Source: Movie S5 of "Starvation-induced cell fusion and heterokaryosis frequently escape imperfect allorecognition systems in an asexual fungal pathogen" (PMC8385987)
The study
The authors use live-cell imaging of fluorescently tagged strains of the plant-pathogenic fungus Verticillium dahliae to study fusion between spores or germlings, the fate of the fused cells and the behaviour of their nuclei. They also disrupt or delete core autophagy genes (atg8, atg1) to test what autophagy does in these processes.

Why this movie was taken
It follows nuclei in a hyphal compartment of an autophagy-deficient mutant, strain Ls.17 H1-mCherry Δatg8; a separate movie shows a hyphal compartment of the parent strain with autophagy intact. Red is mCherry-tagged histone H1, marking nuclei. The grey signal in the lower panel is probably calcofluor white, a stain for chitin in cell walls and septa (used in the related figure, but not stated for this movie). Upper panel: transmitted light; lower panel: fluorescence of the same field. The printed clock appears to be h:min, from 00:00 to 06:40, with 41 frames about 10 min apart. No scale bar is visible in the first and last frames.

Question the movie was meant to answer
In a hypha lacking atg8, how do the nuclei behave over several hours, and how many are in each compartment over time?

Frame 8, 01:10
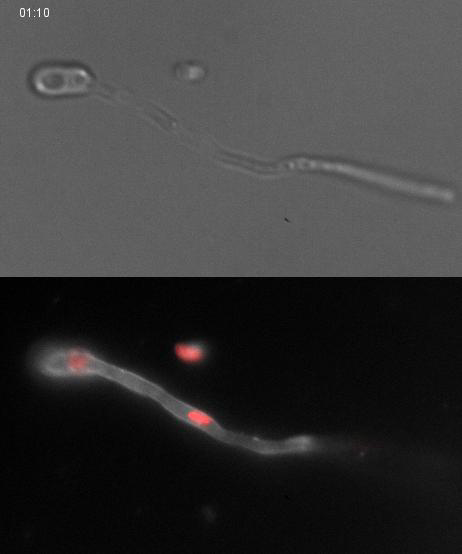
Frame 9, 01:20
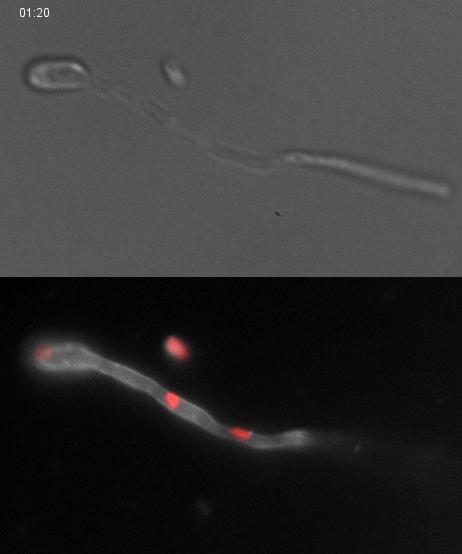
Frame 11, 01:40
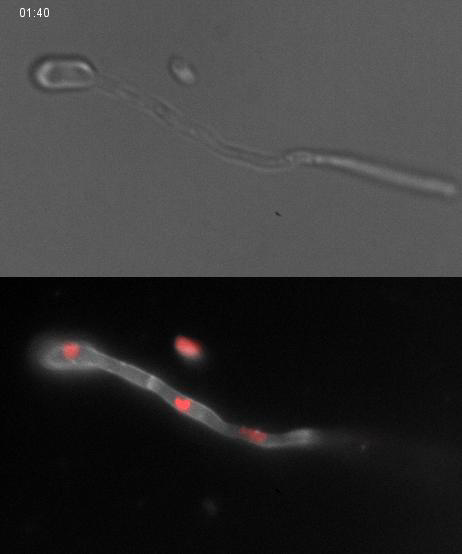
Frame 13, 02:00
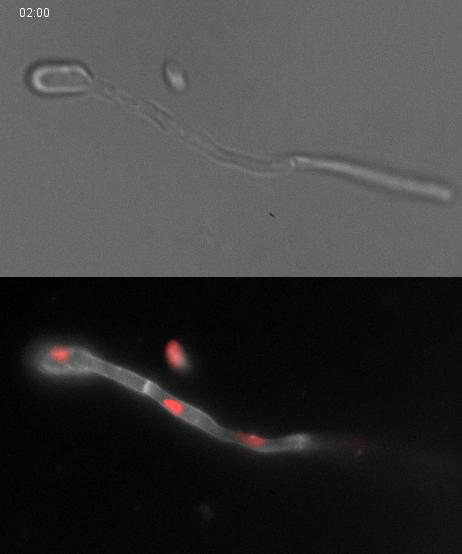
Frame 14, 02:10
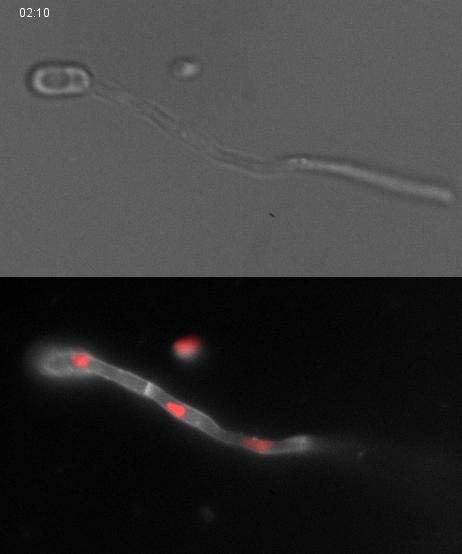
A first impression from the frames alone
One presumed mitosis is followed by one septum, but the septum separates the non-sister spore nucleus and leaves the presumed sisters together. Seen: two nuclei flank the mother's former position at 01:20. A cross-wall is faint at 01:30 and clear by 01:40, and lies on the spore side of both. No wall forms between the pair through 06:40. The site is near the change from narrow tube to wider segment and close to where the proximal tube nucleus stopped. The spore and tube nuclei had shown no visible wall between them for over an hour. Inference: mitosis may have licensed a septum whose position was set by tube geometry or by the spacing of non-sister nuclei. If so, the binucleate compartment arose from septum placement, and failed nuclear removal need not be its origin. This is a competing contribution to the autophagy reading.

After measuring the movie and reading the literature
New cross-wall misses the freshly divided nuclear pair
In the one autophagy-deficient fungal germling filmed, a germ-tube nucleus apparently divided and the only new cross-wall seen formed not between the two likely daughters but between them and the spore nucleus, leaving the pair together for five hours.

This rests on one germling of one mutant strain: one septum birth, no repeat. Three needed tests could not be run: direct lineage, a parental germling filmed through septum birth, and septum position across many germlings. Cause and mechanism are therefore untested.

The description holds. One nucleus sits in the spore and one in the germ tube, with no visible wall between them for over an hour. Between 01:10 and 01:20 the tube nucleus, compact in the preceding frame, is replaced by two smaller bodies on either side of its old position. A wall is first measurable at 01:30 and then stays fixed. It lies on the spore side of both, about 57 pixels from where the mother sat. Between the pair the averaged signal rises by at most 2.6 grey levels, against 66 for the wall. An artificial wall added there is recovered clearly unless very blurred. Single frames do reach 6.8.

That the pair are sisters is inferred, at about 80%. Position and size favour it. Against it, total red is not conserved, the nearer nucleus keeps about three quarters of the mother's red, and the spore nucleus jumped and shrank in the same interval.

The interpretation is weaker. The wall is about one spore length along the tube; one parental germling in Movie S6 has its wall at a similar distance, already present when filming starts. That suggests, from one cell, ordinary placement. Width cannot be sufficient, since a narrower stretch stays open. A plain account is that septation lags mitosis: two undivided nuclei became three and one wall shared them one and two. An earlier V. dahliae paper says dividing tip cells transiently hold extra nuclei until the new septum.

The far end is unknown. A grey patch may be an older wall, and faint red beyond it may be another nucleus. If this is the tip cell, two nuclei are less remarkable.

The paper reports the binucleate outcome, but in what I read not when or where the wall formed. Its counts speak against wall placement as a general source of lasting binucleate cells: about 7-8% of hyphal compartments in the mutants, with no visible bar in wild type or complemented strains. Placement may explain how this pair came to share a compartment; the paper's autophagy claim concerns why one is not then removed. These can be successive steps. This is a real, modest, single-cell case of a known kind.

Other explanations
1. The spore and near-tube nuclei are sisters, so the wall separates sisters (about 0.08). For: the spore nucleus jumped to the spore's far end and shrank in the division interval; the near nucleus keeps more than half the mother's red. Against: the spore nucleus later returns to earlier in-focus values, about 25-32k against 16-27k before, and the tube mother vanished just as two smaller bodies flanked its place. Focus makes this weak evidence.

2. Both nuclei divided and a fourth is out of view (about 0.05). For: faint distal red. Against: it is already present in frames 7-8, before the division.

3. No mitosis; a distal nucleus moved in (about 0.07). For: the mass balance. Against: faint distal red is still seen at frame 13, after the second body arrived, and the mother was compact at frame 8.

4. Sisters, but the missing second wall is a delay or failure caused by atg8 loss (about 0.1). For: no wall in five hours. Against: nothing specific; no parental timing exists.

5. Sisters, but a very blurred or weakly stained wall between them was missed (about 0.05). An injected wall at 10 px blur gives only 7-8 levels, close to single-frame noise.

6. Display or stain artefact (under 0.02). The wall lasts over 30 frames and is fixed in the tube.

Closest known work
Nearest opened: PMC7762394, V. dahliae. Compartments are essentially all uninucleate, except dividing tip cells that transiently hold more than one nucleus until the new septum. Same species and same lag of septum behind division. Left as new: one time course in which the wall appears to leave the latest pair together, in an atg8 mutant.

PMC2276476 (opened), Colletotrichum gloeosporioides: one daughter migrates back into the germ tube before the septum forms; there the wall separates the daughters.

PMC4011870 (opened), Neurospora: states that not every nuclear division is coupled to cytokinesis in filamentous fungi, and that nuclear position and cell cycle set septum placement in A. nidulans.

PMC5951981 (opened), A. nidulans septation signalling; cites Wolkow 1996 on nuclear positioning (title only).

PMC8139932 (opened), nuclear division and degradation in fused V. dahliae cells; no displaced septum in the passages read.

Saunders 2010, Magnaporthe, 'Spatial uncoupling of mitosis and cytokinesis': title only, seen as a reference in PMC11808454 (opened); could not be opened. Possibly closer in concept than any paper opened.

PMC3004950 (abstract only), whole-nucleus autophagy in A. oryzae.

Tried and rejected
- Integrated red as proof of lineage: mass is not conserved, some pixels clip, focus varies.
- Tube narrowing as sufficient cause: s=210-230 is narrower and has no wall.
- Tip growth: the detector returned a constant value, so no claim.
- Hidden second wall: not found; an injection test excludes a sharp to moderately blurred one. A first attempt at that test crashed.
- Deciding whether the patch at s=300 is an older wall: unresolved.

